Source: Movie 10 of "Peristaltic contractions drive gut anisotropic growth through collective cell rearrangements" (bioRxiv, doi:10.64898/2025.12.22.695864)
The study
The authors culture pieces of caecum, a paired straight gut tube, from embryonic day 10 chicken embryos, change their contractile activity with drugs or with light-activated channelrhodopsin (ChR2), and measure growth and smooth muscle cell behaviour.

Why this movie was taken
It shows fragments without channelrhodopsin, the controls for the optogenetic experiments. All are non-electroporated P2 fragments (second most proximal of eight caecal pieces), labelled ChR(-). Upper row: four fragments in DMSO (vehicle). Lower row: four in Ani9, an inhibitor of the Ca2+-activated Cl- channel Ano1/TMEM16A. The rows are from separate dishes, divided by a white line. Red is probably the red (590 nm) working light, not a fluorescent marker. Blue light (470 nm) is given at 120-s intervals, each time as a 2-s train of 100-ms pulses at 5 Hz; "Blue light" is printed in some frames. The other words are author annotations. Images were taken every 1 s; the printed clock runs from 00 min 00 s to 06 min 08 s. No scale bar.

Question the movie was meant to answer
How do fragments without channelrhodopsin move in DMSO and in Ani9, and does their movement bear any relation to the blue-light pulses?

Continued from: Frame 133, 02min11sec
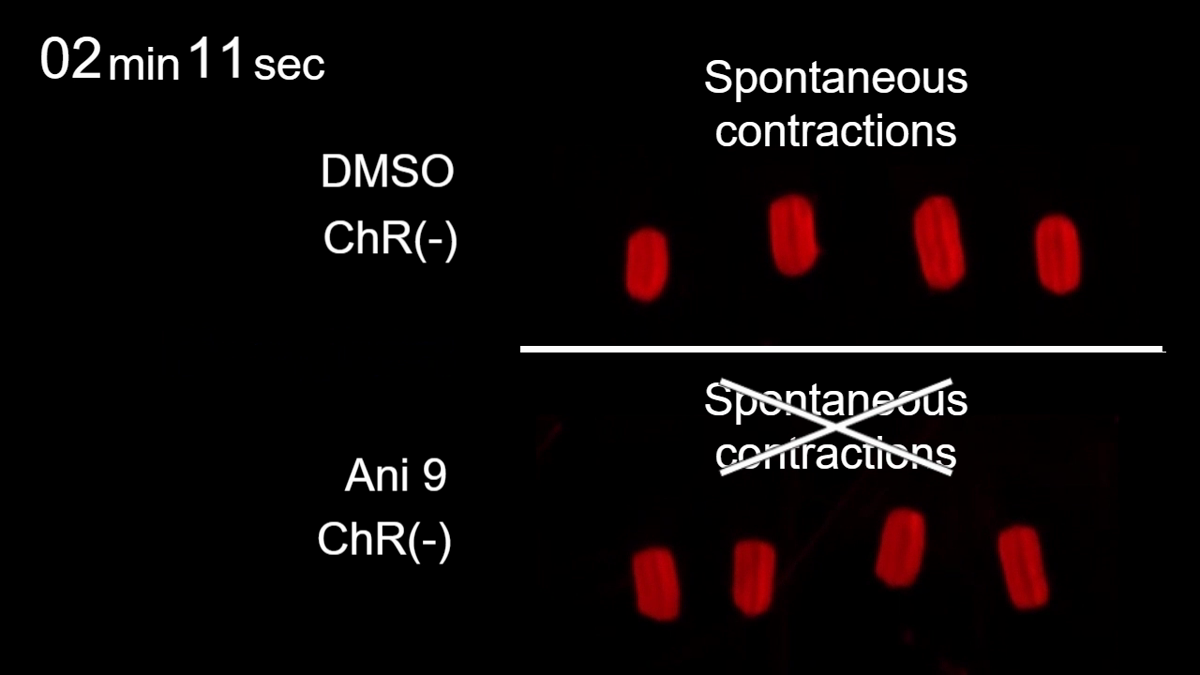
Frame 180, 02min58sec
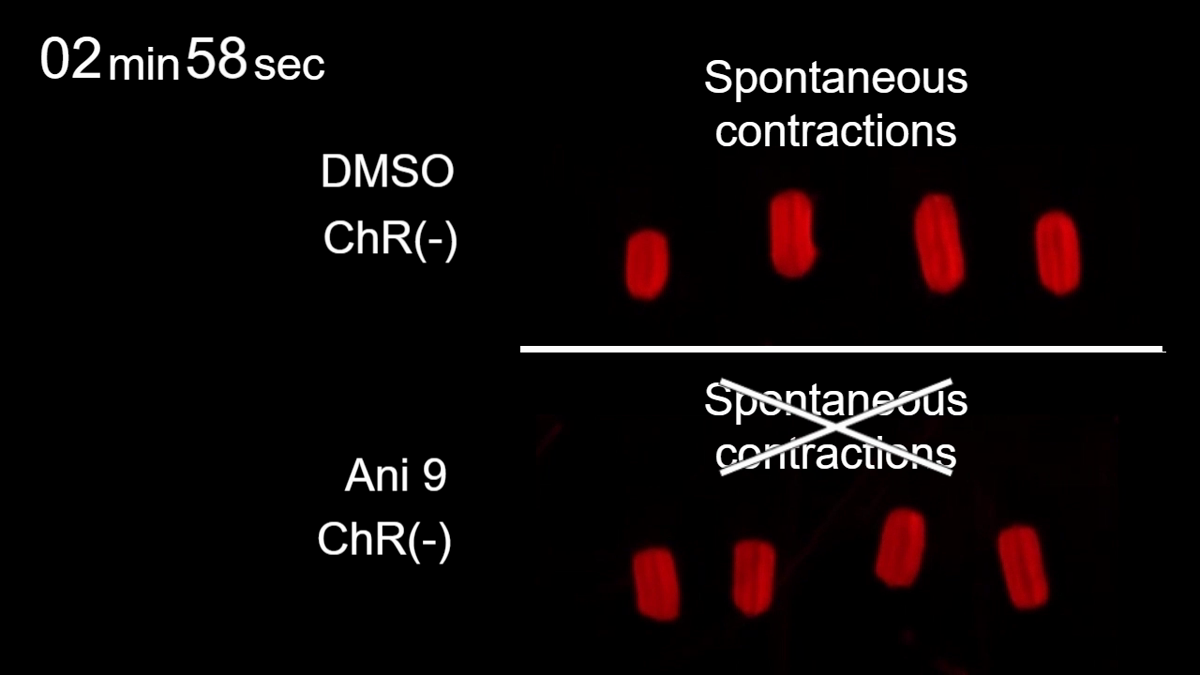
All four DMSO fragments beat in this dark stretch. The left-hand one, after relaxing from its squeeze at the second pulse, contracts again at 153 s, as strongly as before and with no light near, so it can clearly fire on its own. The right-hand fragment is longest at 152 and 171 s; its 77-s wait before the first of these and 19-s wait before the second show a loose rhythm. The second is longest at 166 s and the third at 175 s, each about 13% over rest.

At 178 s the second is squeezing again, drawn in along its middle into a waist. The waist is a wave in transit: it moves from the end away from the Ani9 dish towards the opposite end, more slowly than the wave 12 s earlier and with little lengthening. A beat so soon after another may be weak because the muscle or its Ca2+ supply has not recovered, which is a guess.

The left-hand and right-hand fragments start within about a second of each other at 149 to 150 s, and the second and third are both long at 178 s, so chance overlaps between neighbours are common, or the pieces weakly influence each other. Neither overlap falls near a pulse.

All four Ani9 fragments stay still through nearly three minutes, while every DMSO fragment has now beaten in the dark, strengthening the case for Ano1-dependent pacemaking.

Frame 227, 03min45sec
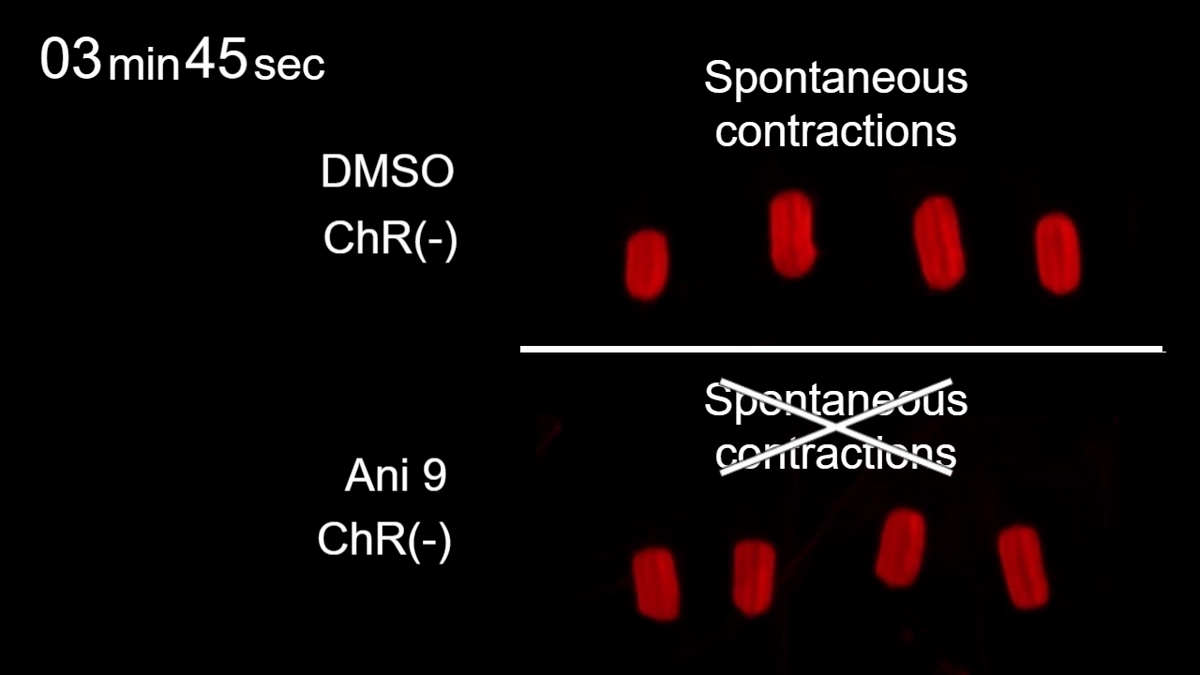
All four DMSO fragments contract again in the dark. The third repeats at 188 s, only 13 s after its last beat, then recoils and rests. At about 203 to 205 s three fragments start within two seconds of each other: the left-hand and right-hand ones, both longest at 206 s, and the second, longest at 209 s, each by 13 to 15% over its starting length. The wave runs from the end facing the Ani9 dish in the left-hand piece and from the opposite end in the other two. The second then squeezes again from about 221 s, and at 225 s a waist is moving along it.

Such a near-simultaneous start could be coincidence, as the third fragment does not join in. A shared disturbance, such as fluid movement in the dish, is also possible: tapping alone can evoke a contraction in older caecal fragments (PMC11903454). It came almost 80 s after a pulse, so light is an unlikely cause.

The left-hand fragment's second dark beat in a row, 53 s after the first, shows that it has an internal rhythm too. The second fragment's last two beats are 15 s apart, again a close pair with the later one weaker.

All four Ani9 fragments keep their shape, extending their quiet to nearly four minutes and further supporting a requirement for Ano1.

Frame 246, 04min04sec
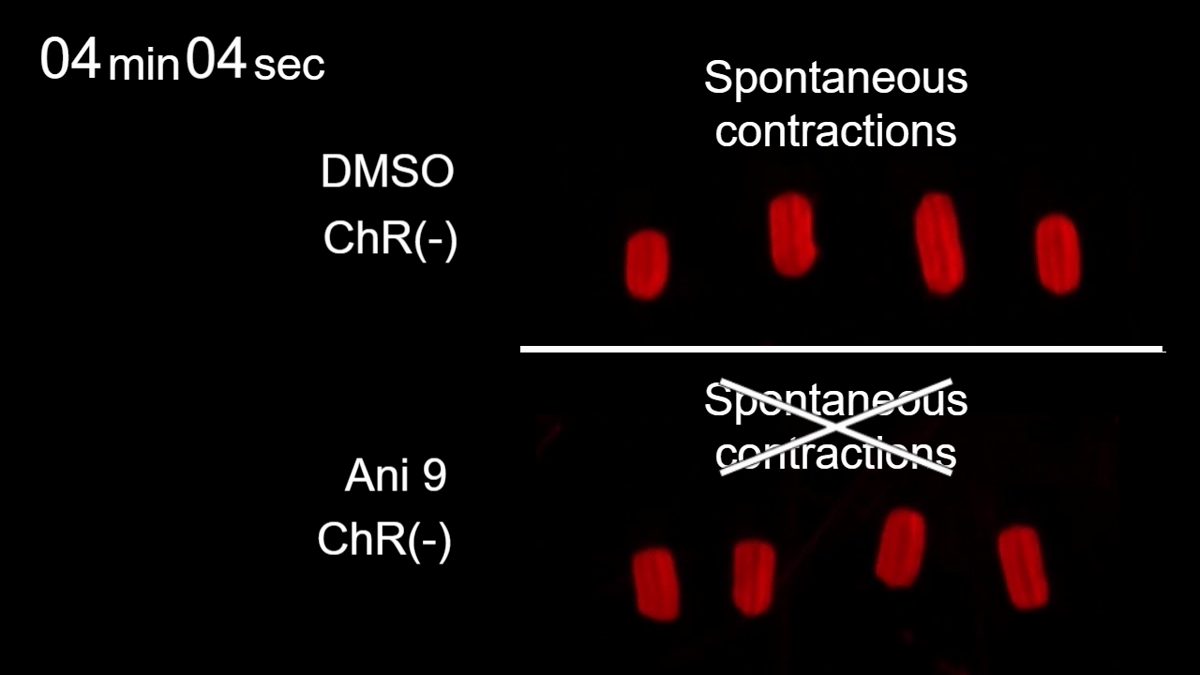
The circular muscle of the third DMSO fragment has begun a new squeeze in the dark, shortly before the third pulse is due. The tube holds its resting shape to 238 s, then lengthens to about 13% by 242 s and is easing slightly at 244 s. The waist seen partway along is the squeeze in transit: it starts at the end facing the Ani9 dish at about 239 s and reaches the opposite end by about 244 s, the same route as this fragment's earlier waves.

This beat comes 54 s after the last, following waits of 70, 72 and 13 s, so this pacemaker mixes long rests with a close pair. Any overlap with the coming pulse would again be chance.

The second fragment relaxes from its previous squeeze, then makes a weak third one between about 235 and 244 s. A shallow waist creeps from the end away from the Ani9 dish and fades before reaching the other end, adding only about 3% to the tube's length. Three beats within 40 s may leave the muscle too little time to recover, so the wave fails to spread.

The right-hand and left-hand DMSO fragments rest, which leaves the left-hand one ready for its light test. All four Ani9 fragments stay still.

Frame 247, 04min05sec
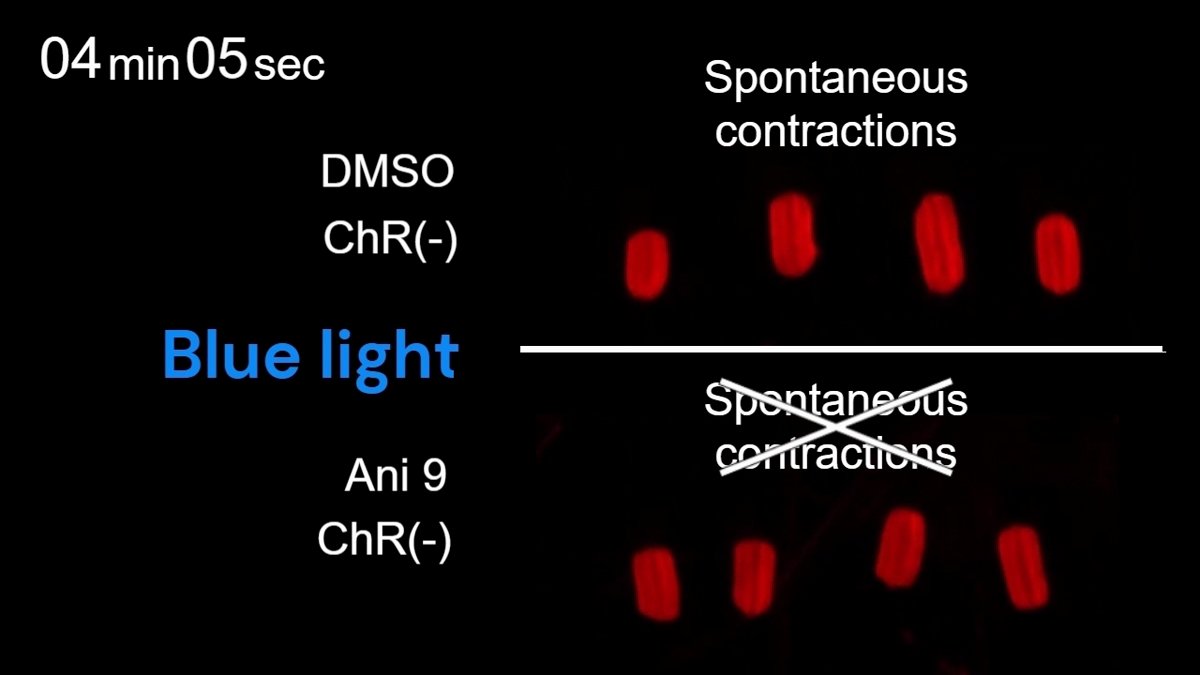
The third DMSO fragment's circular muscle is already relaxing from the squeeze it began in the dark, as the third "Blue light" label appears. It was longest at 242 s and has lost about a third of that lengthening by 245 s. Because the squeeze began at about 239 s, some six seconds before this label, light cannot have started it. As with the right-hand fragment at the first pulse, an internally driven beat has simply overlapped the light. The second fragment is likewise recoiling from its weak squeeze of the preceding seconds.

The left-hand and right-hand DMSO fragments and all four Ani9 fragments do not visibly change in this one second, which is too short to rule out a response. The left-hand DMSO fragment, short and broad between beats, is the one to watch. At the second pulse it began to move in the label's first frame. A prompt repeat would make light sensitivity or heating more plausible, but since it also beats in the dark, one more match could still be coincidence.

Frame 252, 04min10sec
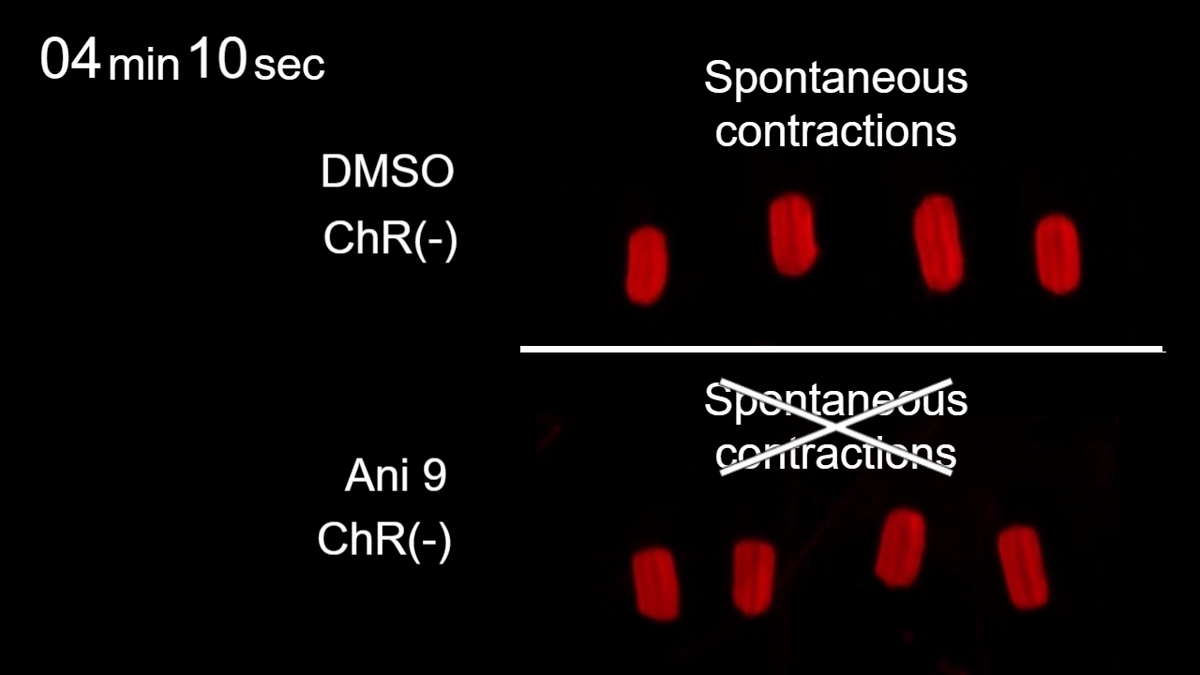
The left-hand DMSO fragment has started another circular muscle squeeze. It stays short and broad until 247 s, starts to lengthen at 248 s, and by 250 s is nearly 13% longer than just before. This time the squeeze starts at the end away from the Ani9 dish and runs towards the other end, the reverse of its earlier waves, so more than one site in this piece can lead.

This is its second beat soon after a pulse, so light sensitivity or heating is harder to dismiss. But the lag is now about three seconds, against almost none before, it ignored the first pulse, and it beat at 153 and 206 s with no light. A squeeze that starts at one end and travels, as its dark beats do, points to the ordinary pacemaker, though light could still nudge a site close to firing.

The third fragment goes on relaxing from the squeeze that started before the light. The second and right-hand DMSO fragments do not start a contraction, and all four Ani9 fragments stay still through the third labelled period. Blue light is therefore not a general trigger here, and gives no sign of bypassing the Ano1 block.

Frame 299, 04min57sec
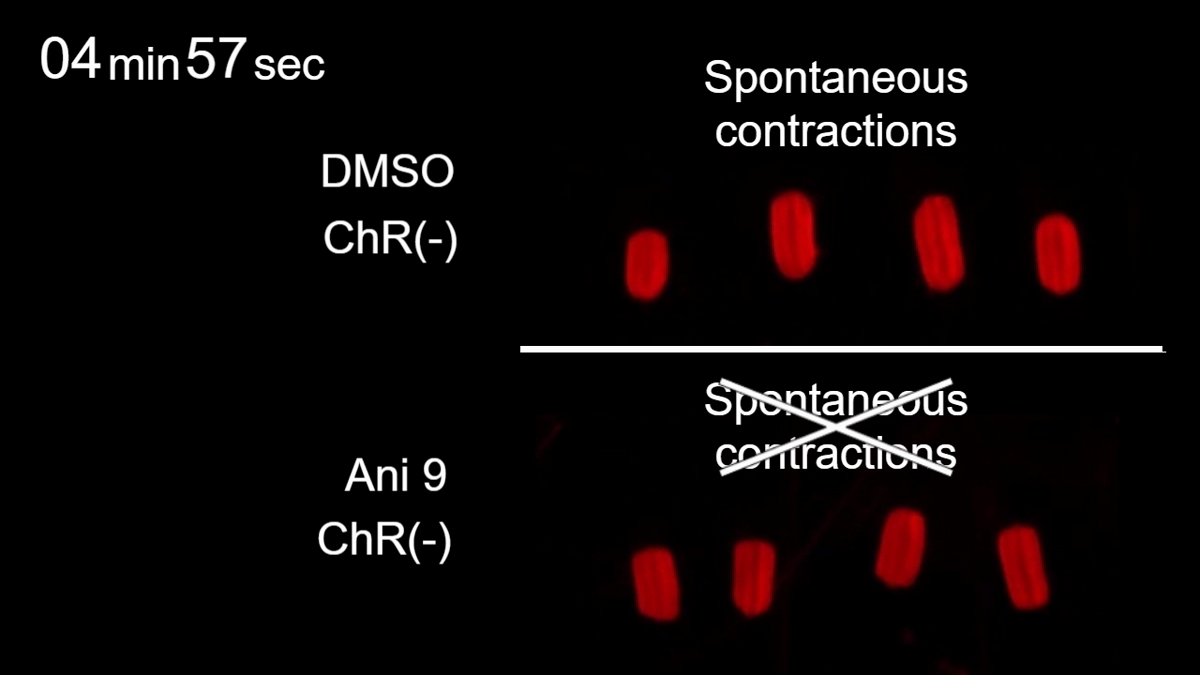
All four DMSO fragments contract in this stretch, starting just after the third label has gone. The right-hand fragment starts at 251 s and is about 13% longer at 254 s; the third starts at 252 s, only partly recoiled from its last squeeze, and is longest at 256 s. With the left-hand one, three fragments thus began within four seconds, about three to seven seconds after the label appeared. A delayed light effect is possible, but the lags differ, no such cluster followed the second pulse, and three fragments also started together in the dark at 203 to 205 s.

The left-hand fragment relaxes only partly, then squeezes again from about 263 s and is longest at 266 s, some 20 s after the label. This close pair resembles those of the second and third fragments in the dark. The third squeezes once more at 282 s. The second rests until about 292 s, then slims and lengthens by about 12%, longest at 296 s. In each fragment the squeeze travels along the tube from its usual end.

All four Ani9 fragments remain still for nearly five minutes, further supporting a need for Ano1.

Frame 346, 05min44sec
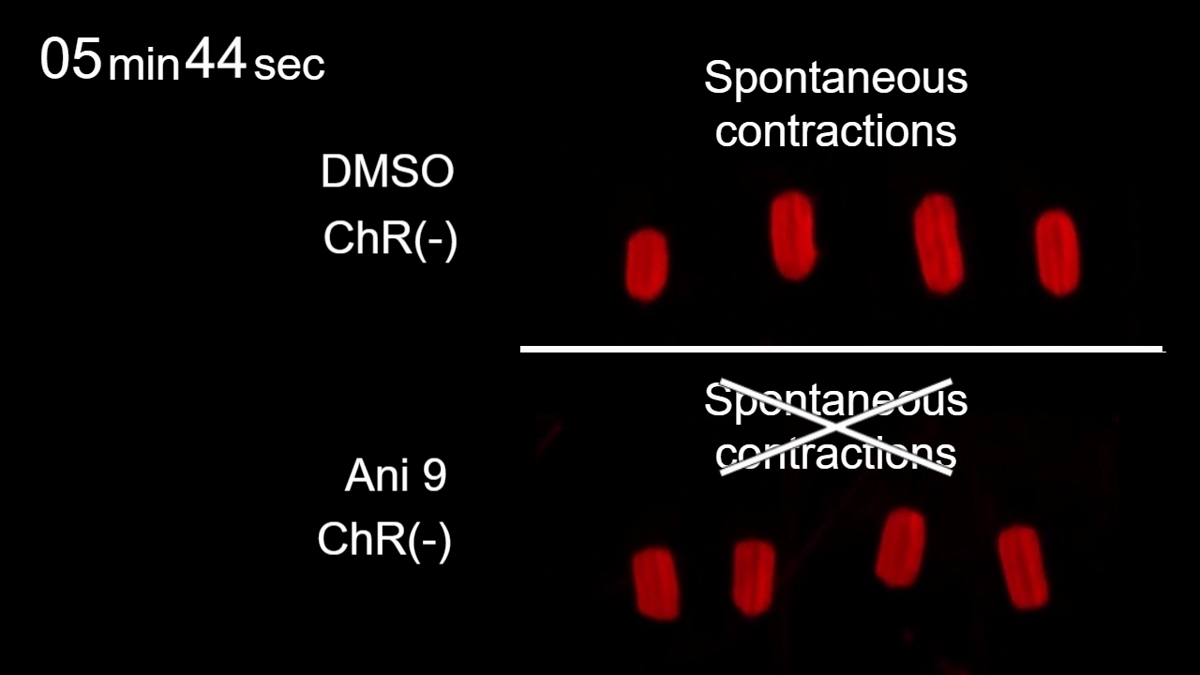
All four DMSO fragments contract again in the dark, each more than once. The left-hand one squeezes at 309 s and again at 329 s, about 10 to 12% each, so it is far from resting and needs no pulse. Its first wave starts at the end away from the Ani9 dish and its second at the opposite end. The right-hand fragment is about 12% longer at 306 s and repeats this fully at 341 s. The second makes a weak squeeze at 311 s, whose waist moves slowly from one end and fades before reaching the other, only 15 s after its last full beat, then a full one at 343 s. The third beats at 329 and 341 s, the later wave again weaker and not reaching the far end.

Starts bunch together at about 303 to 306, 325 to 327 and 337 to 339 s, involving different sets of fragments. Coincidence among four busy tubes can produce some of this, but a weak shared influence, such as fluid movement in the dish, is possible. None of the bunches falls near a pulse, so light does not set their timing.

The left-hand fragment has relaxed again since 329 s. All four Ani9 fragments stay still, consistent with sustained Ano1 block.

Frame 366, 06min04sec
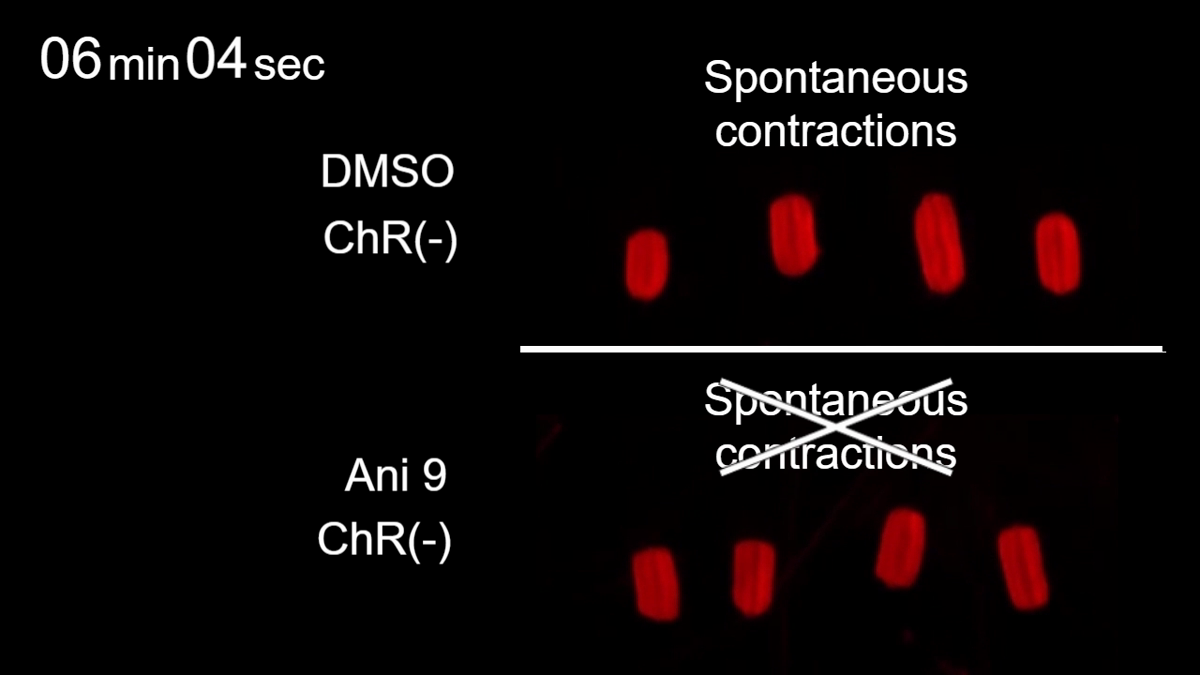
The circular muscle of the third DMSO fragment relaxes and then fires again, while the second and right-hand ones only relax, so the bunched beats just before 344 s were not followed by another shared one. The third tube recoils until about 354 s, begins to lengthen at about 356 s and is longest, by about 11%, at 359 to 361 s. The waist and bend seen meanwhile are the squeeze passing along the tube from the end facing the Ani9 dish. It moves more slowly than this fragment's earlier waves, perhaps because two beats in the preceding half minute have left the muscle less excitable. By 364 s it is shortening again.

The second and right-hand fragments draw back, mostly by 354 s, and then rest, probably as myosin is dephosphorylated and the wall recoils.

The left-hand fragment also rests, but has not fully recovered its original shape: it remains about 4% longer and slightly slimmer than before its first beat. It is a quiet baseline for the pulse due near 365 s. All four Ani9 fragments still hold their shape after six minutes, consistent with continued loss of Ano1-dependent pacemaking.

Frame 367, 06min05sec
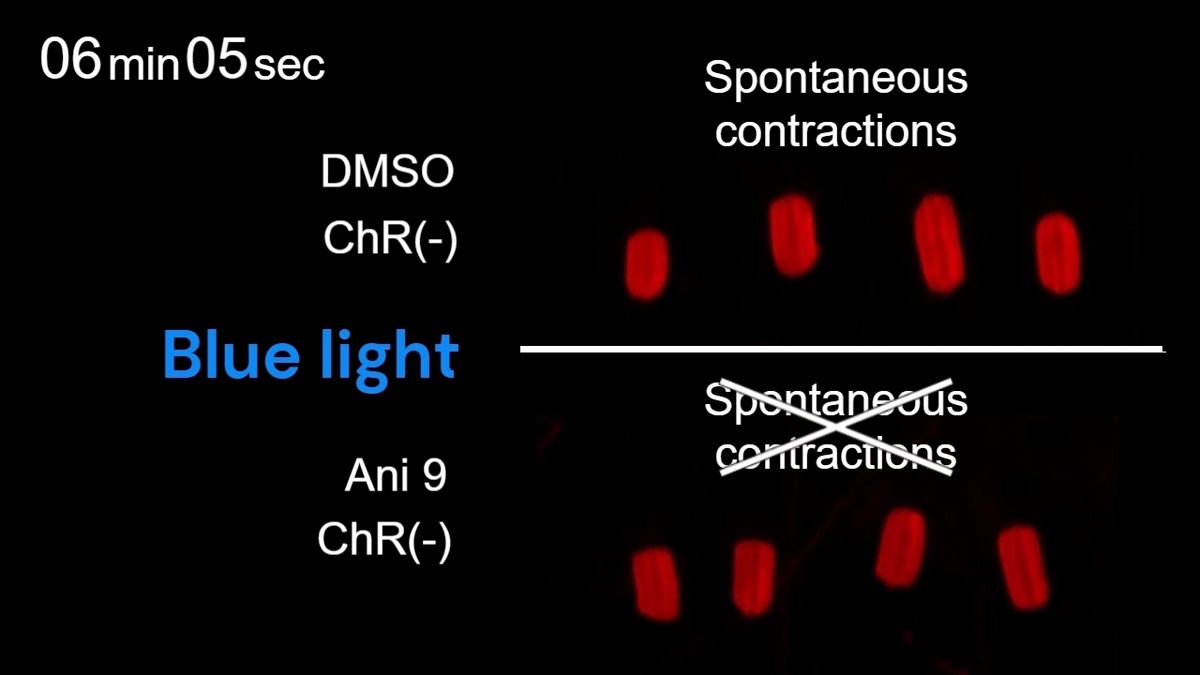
None of the eight fragments starts a new squeeze as the fourth "Blue light" label appears. The third DMSO fragment is still shortening after its recent beat, and the second and right-hand ones are nearly at rest. One second is too short to rule out a response, given the time smooth muscle needs to turn Ca2+ entry into shortening.

The left-hand DMSO fragment again gives the most useful test. It has been relaxing since its dark beat at 329 s, and it began to squeeze within about three seconds of the second and third labels. A prompt squeeze would keep light sensitivity or heating open, while rest would favour coincidence. Its recent beats in the dark were 20 to 53 s apart, however, so after 36 s of rest it may be due to fire anyway. The record ends at 368 s, so a later response could be cut off.

The Ani9 fragments meet this pulse as still as before, with no immediate sign that light bypasses the Ano1 block.

